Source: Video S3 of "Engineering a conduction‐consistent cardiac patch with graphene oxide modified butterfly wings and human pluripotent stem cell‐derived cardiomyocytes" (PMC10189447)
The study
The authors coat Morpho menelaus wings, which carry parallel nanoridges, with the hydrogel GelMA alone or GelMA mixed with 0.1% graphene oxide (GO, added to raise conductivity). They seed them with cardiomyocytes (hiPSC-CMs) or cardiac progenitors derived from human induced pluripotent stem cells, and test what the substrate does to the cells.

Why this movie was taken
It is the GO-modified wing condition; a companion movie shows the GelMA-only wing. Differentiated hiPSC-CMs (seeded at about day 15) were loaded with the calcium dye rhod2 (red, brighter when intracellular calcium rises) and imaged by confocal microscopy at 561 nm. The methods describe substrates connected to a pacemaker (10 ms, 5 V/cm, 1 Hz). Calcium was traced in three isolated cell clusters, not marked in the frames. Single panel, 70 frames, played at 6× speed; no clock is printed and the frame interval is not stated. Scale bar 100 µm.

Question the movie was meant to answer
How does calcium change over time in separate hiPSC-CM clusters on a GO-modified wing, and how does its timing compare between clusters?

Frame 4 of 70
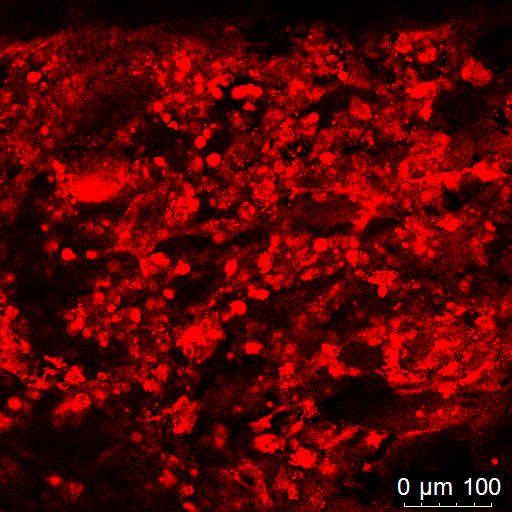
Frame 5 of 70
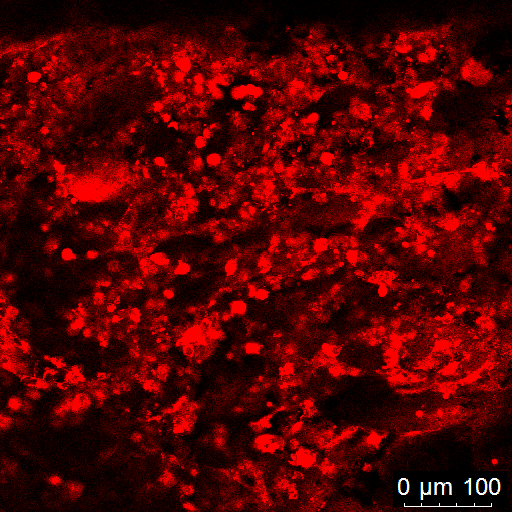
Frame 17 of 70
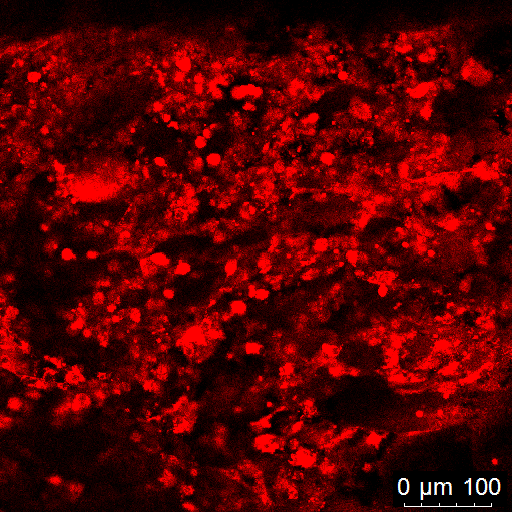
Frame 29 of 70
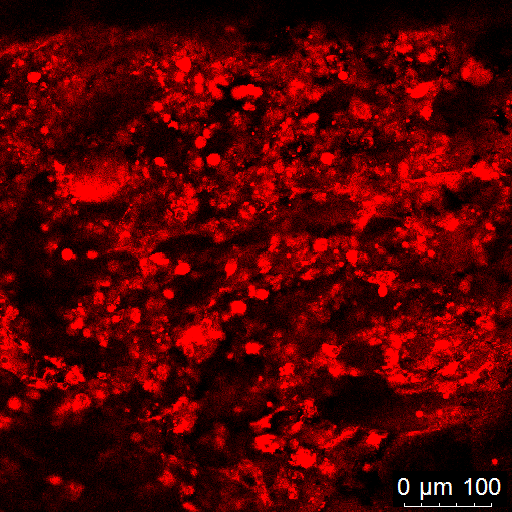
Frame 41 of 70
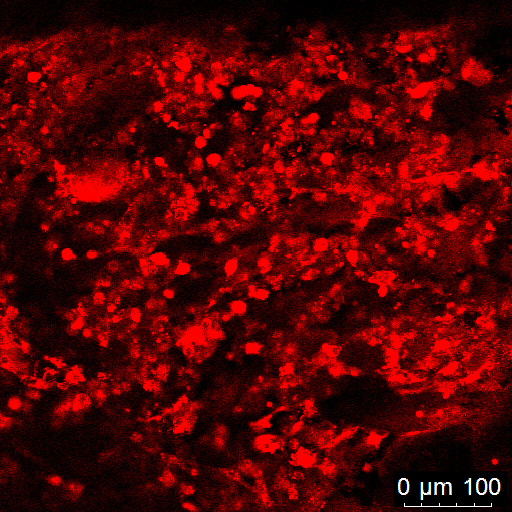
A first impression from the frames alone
The shared beat wanders in phase against the frame clock and reverses direction, which argues against perfectly fixed pacing. Seen in frames: the whole responding area is lit at frames 4 and 8. At frames 12 and 16 the upper cells are caught before firing. At 20 only the uppermost are unfired, by 24 none are, and at 60 and 64 the lower groups already look further into decay. The onset therefore moves later and then earlier relative to the frame. A fixed 1 Hz pacemaker sampled by a constant frame interval would drift in one direction only. Inference: the tissue may be firing spontaneously as one coupled unit with small beat-to-beat variability, or pacing capture may have variable latency. This could help separate pacing from intrinsic coupling, which the notes left open. Uneven frame timing would give the same pattern.

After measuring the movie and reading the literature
"Paced" heart sheet may keep its own beat
In one field of human stem cell-derived heart cells on a graphene oxide-coated butterfly wing, 17 shared beats wander slightly in timing and, on the paper's own time axis, come about every 3.4 seconds, which does not fit the stated once-per-second pacemaker; whether they are spontaneous is untested.

What could not be tested comes first: pacing off, the stimulator log and raw frame times are all missing, so the cause of this beat is inferred.

If heart cells follow a pacemaker, their beat should keep step with a regular clock. The microscope supplies one: each frame is scanned from the top, so the line at which tissue brightens tells when it fired.

The observation holds, in one field and 17 beats. Calcium rises every fourth frame with no stage drift, and 212 of 220 active tiles follow this beat. In frames 12 and 16 the top of the field is caught before firing, in 20 partly, in 8 and 24 it has largely fired. Fitted intervals run from 3.8 to 4.3 frames, moving later, earlier, slightly later and earlier again. Simulated perfectly regular movies vary at most 0.6%, the real one 2.7-2.9%. Left and right halves, fitted separately, agree (r = 0.9). Only beats 1-6 show the onset directly; later ones are read from decay, and the last three are least certain.

The interpretation is partly supported. Perfectly regular firing is excluded if frames are evenly timed. The rate adds a second argument: Figure 5d plots 17 peaks on a 60-second axis, one every 3.4 seconds, 0.29 Hz rather than 1 Hz. A faster beat disguised by slow sampling is rejected. On that axis firing has no preferred phase against a 1-second train. This rests wholly on the printed axis: with a frame interval of 0.25 seconds the same beats would lock to 1 Hz.

Spontaneous firing is the likeliest cause, about 0.7. Timing errors accumulate over the whole series (P about 0.01), but the six directly seen beats alone do not separate this from variable pacing delay (P = 0.10 or 0.33). Methods mention 'spontaneous' rises while Results say 'under electrical stimulation'. The authors' spontaneously beating single cell runs about twice as fast as the sheet, which neither settles nor helps the case. Uneven frame timing could cause some wander.

The variability matches unpaced hiPSC clusters (3.0%), and hES-derived clusters with intervals up to 3.9 s are known. What is new is the setting: a shared, wandering, slow beat in a preparation described as paced. The GelMA movie shows no shared beat, but is one field at another scale, so nothing here tests the effect of GO.

Two late, weak peaks of trace 3' in Figure 5d look like scan timing, since 4 of the 14 largest regions, all in the upper field or reaching it, show the same delay. Which region 3' is remains inferred.

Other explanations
1. 1:1 capture at 1 Hz, 0.252 s per frame, variable or drifting latency: needs a 17.6 s movie against 60 s in Fig. 5d. If the axis were wrong this would fit the rate well (vector strength 0.99). White latency jitter is disfavoured by the whole series, not by beats 1-6 alone. About 8%.
2. Every third or fourth stimulus captured: needs 53 or 70.5 s; a 3/4 mixture would give steps over 1 frame, intervals span 3.8-4.3. About 5%.
3. Uneven frame intervals: shifts all tissue equally, as seen; not excluded without timestamps. Dropped frames would give whole-frame jumps, not seen. If the scan fills the interval, frames cannot shorten to give the +0.28 step (inference; fit best at a full-frame scan, a check, but template and onsets were fitted assuming it). As cause of the wander about 10%; it would not restore 1 Hz.
4. Stimulator actually at about 0.29 Hz and drifting: about 4%.
5. Aliasing: rejected. Below 1%.
6. Movement or display artefact: no shift. Below 1%.
7. Amplitude loss or bleaching mimicking late advance: may contribute to beats 15-17; wander survives dropping the amplitude-drift term.
Probabilities overlap because rival 3 concerns the wander, not the rate.

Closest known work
Nearest: PMC6773847 (opened): 19 spontaneously beating hiPSC clusters, interval CV 0.030 +/- 0.003 at 1.26 Hz (0.78-1.92). Same: size of variability. Differs: every cluster faster than 0.29 Hz, unpaced, electrodes, no wing or GO. Left as new: only the setting, shared wander across one GO-wing field described as paced at 1 Hz.
PMC8178324 (opened): 27 hES-cardiomyocyte clusters, mean intervals 0.75-3.9 s. Same: slow collective beating, including 3.4 s. Differs: agarose chambers, unpaced.
PMC6403385 (opened): correlated intervals in hiPSC-CM aggregates; 17 beats here cannot test scaling.
PMC5106508 (abstract only): fractal beat variation in hiPSC-CMs.
PMC10189447 (source, opened).
Searches on scan timing and failed capture gave nothing closer.

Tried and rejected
Drift, repeated frames: none. Aliasing: rejected. No amplitude drift: same wander. Constant period plus noise: rejected.
Against or inconclusive: white latency not rejected in beats 1-6; phase lock to 1 s would be strong under other frame intervals; 8 of 220 tiles off the beat; single cell faster than the sheet; random-walk fit is permissive. Left-right offset of about 0.05 frame not read as conduction, halves had separate templates. S1 unusable as control. Top-row ratios at beats 3-4 meaningless, peak near zero. My earlier '17.5 beats' for Fig. 5d is corrected to 17 peaks.

